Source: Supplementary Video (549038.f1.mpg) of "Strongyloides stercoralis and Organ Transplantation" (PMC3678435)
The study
A clinical case report of a 60-year-old heart transplant recipient on immunosuppressive drugs who became severely ill two months after transplantation. The parasitic nematode Strongyloides stercoralis was identified in his bronchoalveolar lavage during life, and he was treated with ivermectin and albendazole. The report covers the clinical course, the autopsy and the difficulties of diagnosis.

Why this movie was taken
At autopsy a peritoneal exudate was found on the serosal surface of the anterior rectum and the bladder dome. Material was washed from it and examined; this is the only movie in the report. It is a single colour view with black bars above and below. No stain, fluorescent marker or genetic label is described, so the red and orange colours should not be read as reporters. Magnification, scale, frame interval and imaging set-up are not given, and there is no printed clock. The paper does not identify individual objects in these frames.

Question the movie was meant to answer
What do the washings from this exudate contain, and what is the condition of any organisms present?

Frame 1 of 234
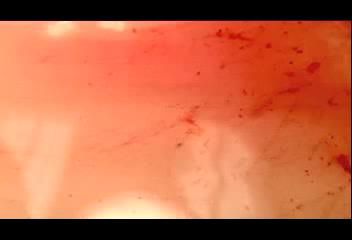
The system is a fluid wash of a peritoneal exudate from a heart recipient with *Strongyloides stercoralis*, and it may hold host blood, inflammatory debris and worms. In other work, adult females live in the small-bowel mucosa and some of their larvae become infective inside the host, crossing the gut wall or perianal skin to renew the infection. Immunity normally keeps this cycle small. Immunosuppression, especially with corticosteroids, can let it expand into hyperinfection, with larvae spreading beyond the gut and lungs. Larvae on the outer surface of the rectum or bladder would fit such spread.

The movie tests whether worms are present and alive. Undulation that bends a body independently of the fluid would show working nerve and muscle despite treatment: ivermectin paralyses nematodes through glutamate-gated chloride channels, while albendazole disrupts their microtubules.

At this moment the wash looks blood-tinged, with dense dark red clumps, probably clot or bloody exudate, and many small specks that are likely cell clusters or debris. Among them lie a few faint, thin, curved threads, including a small curl near the largest clump. These could be larvae, but fibrin or mucus strands could look the same, and a single still frame cannot show whether anything is alive.

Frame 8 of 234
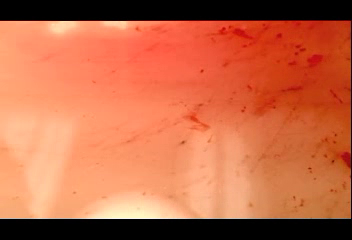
One thread is probably a living larva: beside the dense clots in the bloodiest part of the wash, it opens from a tight hook into a nearly straight rod, while the specks and clots around it largely keep their spacing. In nematodes generally, muscle contracting on one side bends the body against its pressurised fluid and stiff cuticle, and relaxation or contraction of the opposite side straightens it. A larva doing this would still have working neuromuscular control. A single uncurling is not proof, since a fibrin strand could unfold or rotate in the current. Repeated bending in both directions would settle it.

The clots and specks mostly drift together, so the fluid is carrying them. The forked strand at the centre moves with this drift and shows no bending of its own; it looks fuller partly because surface ripples are settling. It is more likely fibrin or bloody exudate than a worm.

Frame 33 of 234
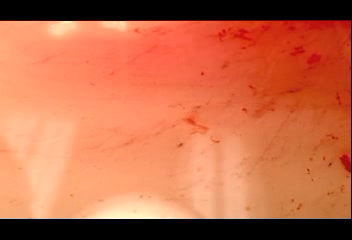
At least two thread-like bodies now bend on their own, which makes living *Strongyloides* larvae the more likely reading. Just below the forked strand, a short, nearly straight thread first folds sharply near its lower end, then opens into a broad C, edging about a third of its length away from the strand while nearby specks keep their places. A larva would do this by contracting muscle along one side of its body and then easing the bend; passive fibrin would more likely turn with the flow or hold its shape.

Near the bloodiest edge, the thread that earlier uncurled stays almost straight and swings to a steeper angle, with a thicker spot at its middle. Turning without bending could be active or passive, so it adds little.

Two neighbouring specks also draw together into a short rod and then a comma-shaped body, either one curled worm whose middle was hard to see or a worm against a speck. Above the large clot, several specks gather into an irregular cluster, which could be a worm tangled in exudate or clot fragments shifting. The forked strand still shows no clear bending. Paralysis by ivermectin therefore looks incomplete, though sustained undulation has not yet been seen.

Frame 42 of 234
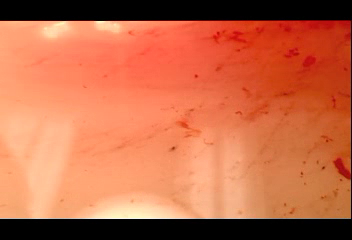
At least two thread-like bodies keep changing shape, so living larvae remain the best reading, though the movements are small and partly within the limits of this blurry view. The thread below the forked strand, a smooth C at the start, now has a small hook at one end and a straighter tail. The comma-shaped body beside the bloodier exudate opens into a low arch, so it is probably one flexible worm. In nematodes, such uneven curvature arises when muscle contracts along only part of the body. Neither thread clearly moves beyond the shared drift, as expected for bending without effective swimming; weakness, drug effect or viscous exudate could each explain this.

The surface reflections shift too, so some of the drift earlier attributed to fluid is probably camera or dish motion. The large clot comes further into view without clear deformation, and the forked strand still shows no convincing bending. Travelling waves of undulation are not yet evident.

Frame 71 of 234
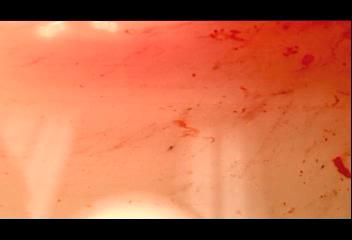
Three thread-like bodies now bend while their surroundings hold still, and two of them reverse their curve, which strengthens the case for living *Strongyloides* larvae. Below the forked strand, the upturned end nearest the strand flattens while the far end turns down, so midway the body carries two opposite curves and it ends hooked the other way. A larva would do this by relaxing muscle on one side at one end and contracting the opposite side at the other; a rigid strand rolling over could not carry both curves in turn. The larva also advances about a third of its length away from the strand.

Near the bloodiest edge, the almost straight rod folds into a sharp V within the first half and holds it. It folds to the side opposite its original hook, so this body too has bent both ways.

The arch beside the exudate comes apart: one end is a speck that stays put, while a short curved body draws away from it, so I now favour a worm and a separate speck. Above the large clot, the cluster resolves into a slender arched thread that lifts off a dark speck below it.

The clot and specks keep their spacing, so neither flow nor dish motion explains these bends.

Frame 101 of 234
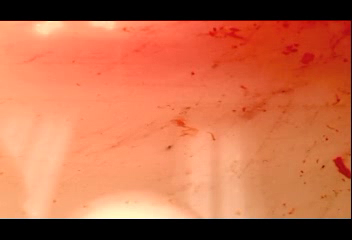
A bend now passes along the larva below the forked strand, the first sign here of true undulation. The hook at its far end broadens into an arch, then the far end straightens while the remaining bend lies nearer the strand, so the body tilts upright as the curve shifts along it. In nematodes, muscle activity handed from segment to segment makes such a wave; in *C. elegans*, bends travel from head to tail (PMC4277086). If this worm is moving forward, its far end is the head, which fits its slight further advance away from the strand. A stiff hook rolling over would keep its bend in one place along the body.

Above the large clot, the slender thread with a darker end straightens from a shallow trough into a faint wave and lifts farther from the dark speck below it, by about a third of its length. A larva could do this by easing one bend as it advances.

Near the bloodiest edge, the upper arm of the V tips a little more upright early on, but the angle between the arms stays near 100 degrees.

The clots keep their outlines, and the slight, even spreading of specks suggests the camera moved closer.

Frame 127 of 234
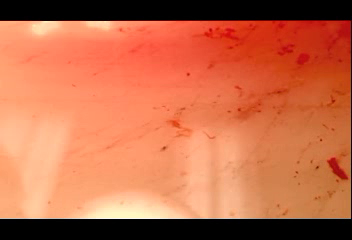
The larva below the forked strand starts a second bend, opposite to the one still fading along its body, the strongest sign yet of living neuromuscular control. Its far end turns up almost at once, while the part near the strand still holds the old curve, and the new bend then moves inward to about two thirds of the way along, leaving a J. Alternating bends that begin at the same end and pass along the body are what a working nematode motor circuit produces. Dorsal and ventral muscle must take turns; work in *C. elegans* suggests that slow alternation does not require inhibition of the opposing side (PMC7986531). Rolling could not give one end a new curve while the other keeps its old one. The larva gains a little more ground away from the strand, which stays unchanged.

Above the large clot, the wavy thread seems to part into a short rod and a speck. Both keep shifting together away from the dark speck below, so they are more likely two ends of one larva whose middle has tilted out of view than separate objects.

The folded thread near the bloodiest edge largely holds its shape. Clots and specks shift together, probably from camera or dish motion.

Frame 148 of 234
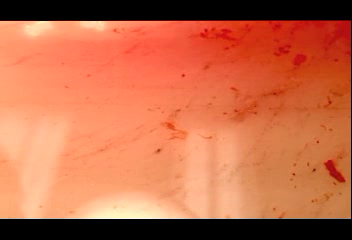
The larvae keep bending, each on its own schedule, so motor activity persists in at least two worms. Above the large clot, the short rod bends early into a small hooked arch and then largely holds it. A larva would do this by contracting muscle along one side of part of its body. The neighbouring speck keeps its place at the rod's end as both edge away from the dark speck below, so it is probably the larva's other end, with the stretch between still out of view.

Below the forked strand, the J-shaped larva opens gradually into a shallower, flatter arc. Its bend loses depth rather than moving far along the body, probably as the muscle holding it relaxes, although rolling could add to the change. It edges only slightly farther from the strand.

Near the bloodiest edge, the folded thread keeps its V at about 100 degrees. One worm can therefore lie still while others in the same fluid bend, through entanglement, rest or poor condition.

The large clot keeps its outline while everything shifts together.

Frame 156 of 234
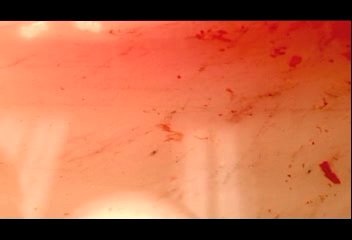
The larvae change little over this short interval, but the one below the forked strand goes on flattening. Its shallow arc loses more depth, as expected if its body wall continues to relax; the step is small, though the stationary strand and specks beside it change far less. Eight frames give little time for bending this slow, so the near-stillness is no sign of a pause.

Near the bloodiest edge, the folded thread keeps its V, and above the large clot the short hooked rod stays arched, with its neighbouring speck still beside it. Steady shapes like these could reflect sustained muscle tone, rest or weakness; they are too brief to indicate paralysis or death, and an inert strand would also hold its shape.

The clots, specks and threads shift together, probably through camera or dish motion, and no worm gains ground that can be told from it in so few frames. The evidence for life still rests on the earlier bending, especially the bends that began at one end and passed along the body.

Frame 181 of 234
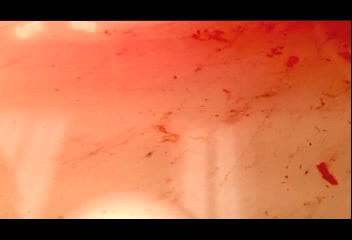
The bend passes farther along the larva beside the forked strand while a new one starts behind it, so its undulation continues. The dip that lay toward its far end comes to lie just on the strand side of mid-body, and about midway through the interval the far end turns down, leaving two opposing curves. In a nematode, that posture arises when dorsal muscle shortens in one stretch and ventral muscle in another, and each bend here has begun at the same end. The curves are faint, so a roll could contribute, but it would not move a dip along the body.

The wave now brings little forward progress: the larva keeps almost the same distance from the strand, perhaps because these bends are shallow.

Above the large clot, the short rod stays hooked past mid-interval, then opens toward a nearly straight, slanted rod, as expected if its contracted side relaxes. The speck beside it moves with it.

The folded thread near the bloodiest edge keeps its V, and the forked strand and clots hold their outlines.

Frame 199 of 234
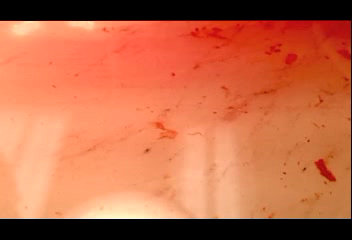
The larva beside the forked strand keeps bending slowly, so this is a gradual change of posture rather than rest. The downturn at its far end deepens into a clear arch, and the dip beyond it drifts a little nearer the strand. Two opposing curves along one body require dorsal and ventral muscle tone in different regions. They lie a little under half a body length apart, so a whole wave would roughly span the worm. In *C. elegans*, waves longer than the body are typical of swimming in thin fluid and shorter ones of crawling or thick fluid (PMC4277086), so this larva may be working against a surface or viscous exudate.

The bending moves it hardly at all relative to the strand and specks.

Above the large clot, the short rod loses its slight remaining bend early and then stays straight, probably finishing the relaxation seen before, although this is close to the limit of the blurry view. Near the bloodiest edge, the folded thread keeps its V.

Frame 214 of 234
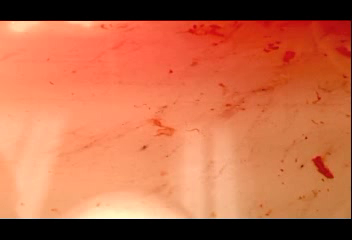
Two larvae go on adjusting their posture, each by a small amount. Above the large clot, the short rod that had straightened stays so for most of the interval, then bends gently late on, its end nearest the neighbouring speck flattening toward it. A larva would do this by shortening muscle along one side of that stretch. Having arched, opened and now begun to bend again, the rod behaves more like a worm than a strand of fibrin, though a slight roll could contribute.

The slender larva beside the forked strand still carries opposing curves, and their balance shifts: the arch at its far end strengthens a little while the dip on the strand side grows shallower. This would fit an older bend fading from one end of the body as a newer one builds at the other.

Near the bloodiest edge, the folded thread keeps its V unchanged. Clots, specks and threads shift back and forth together, probably from camera or dish motion, and neither bending larva gains clear ground over so short a stretch.

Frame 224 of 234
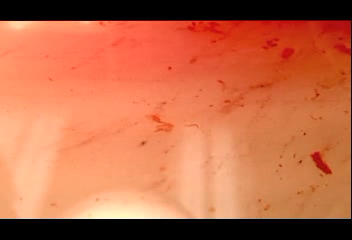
The larva beside the forked strand adjusts its posture again, while the other worms mostly hold theirs. Its two opposing curves become closer to a single low arch: the dip on the strand side shrinks to a trace at that end early in the interval, while the far end stays turned down. Because this dip had already moved along the body toward the strand, its loss probably marks an old bend running out at that end, as happens when an undulation reaches the end of a worm. The change is small, and a slight roll could also hide a curve.

Above the large clot, the short rod keeps its recent gentle bend, its tip almost reaching the neighbouring speck. Near the bloodiest edge, the folded thread keeps its V.

Clots, specks and threads shift together, and neither bending larva visibly advances here. Slow, shallow bending like this fits living larvae whose movement yields little propulsion, without showing why they are so sluggish.

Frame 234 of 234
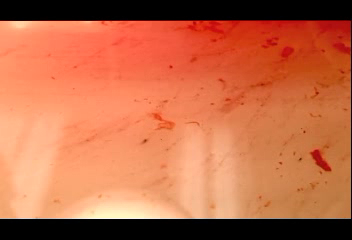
The thread above the large clot probably is one larva, still changing posture as the movie ends. Its gently bent rod and the neighbouring speck join early in the interval through a faint, low stretch, making a shallow trough that persists to the end. The two have joined and parted before and have moved together away from the dark speck below, by about one body length since they first lifted off it. A flexible body whose middle goes in and out of view explains this better than two objects. Local muscle contraction or a slight roll could bring the middle into view.

The larva beside the forked strand keeps its low arch, and the folded thread near the bloodiest edge keeps its V.

Overall, the washings probably contain living larvae. Curve reversals and bends passing along one body show neuromuscular function surviving treatment, at least in some, and two worms slowly changed place among stationary debris. Vigorous swimming never appears, and this movie cannot establish species, larval stage or the cause of their sluggishness.

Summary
In hyperinfection, known from other work, immunosuppression lets *Strongyloides* larvae multiply their cycle inside the host and spread beyond the gut (PMC10639005). Here, a blood-tinged peritoneal wash holds clots, debris and several thread-like bodies, probably larvae. Nematodes bend by shortening dorsal or ventral body-wall muscle against a pressurised body cavity.

The thread below the forked strand undulates slowly. It curls into a C by frame 33, is hooked the opposite way by 71, and reverses again soon after 101. Each new bend starts at the end away from the strand and passes toward it: one between about frames 55 and 125, the next from about 100 until it fades near 220, as a third builds behind it. The body moves about one length away from the strand by frame 127, then makes little further progress while still bending. Near the bloodiest edge, another thread uncurls by frame 8, folds the opposite way into a V between 42 and 60, and then holds it at about 100 degrees. A third, above the large clot, repeatedly arches and straightens and moves about one length away from a nearby speck between frames 62 and 234. The large clot and forked strand do not bend. No frame interval is given, so rates are unknown.

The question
The movie largely answers it. The washings contain clot-like material, debris and at least three slender bodies that change shape independently of their surroundings. They are probably living nematode larvae with working nerve and muscle. The best evidence is the thread below the forked strand: opposite bends begin at one end and pass along it while it moves among stationary debris, beside a strand that does not bend. Rolling or drift explains single changes but not this series. Movement is slow and weakly propulsive. Species, larval stage, worm number and drug effect cannot be established; *Strongyloides* rests on the clinical context. Worms that stay still cannot be called dead.

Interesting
First, progress fades before bending does. The undulating larva covers about one body length by frame 127, yet later, shallower bends barely move it. Weakness, cooling after death, residual ivermectin or contact with the dish or exudate could explain this. I am fairly sure of the slowing, but not of its cause. Timed, scaled recordings of washed larvae at 37 °C, with drug assays and untreated controls, would separate these.

Second, activity differs between worms: the thread beside the forked strand keeps changing posture while the V-shaped one holds its fold from about frame 60 to 234, after bending freely before. This could reflect differing viability, drug exposure or larval stage, or entanglement. I am fairly sure of the difference. Tracking individuals at higher magnification, with touch tests, viability staining and staging, would help.

Third, the undulating larva carries opposite bends about half a body length apart, so one wave roughly spans its body. In *C. elegans*, waves longer than the body are typical of swimming in thin fluid and shorter ones of crawling or viscous fluid (PMC4277086), so this larva may be pushing against a surface or thick exudate. My confidence is low, because one blurry worm was measured and species differ. Recording larvae in fluids of known viscosity, scoring wavelength and speed, would test it.

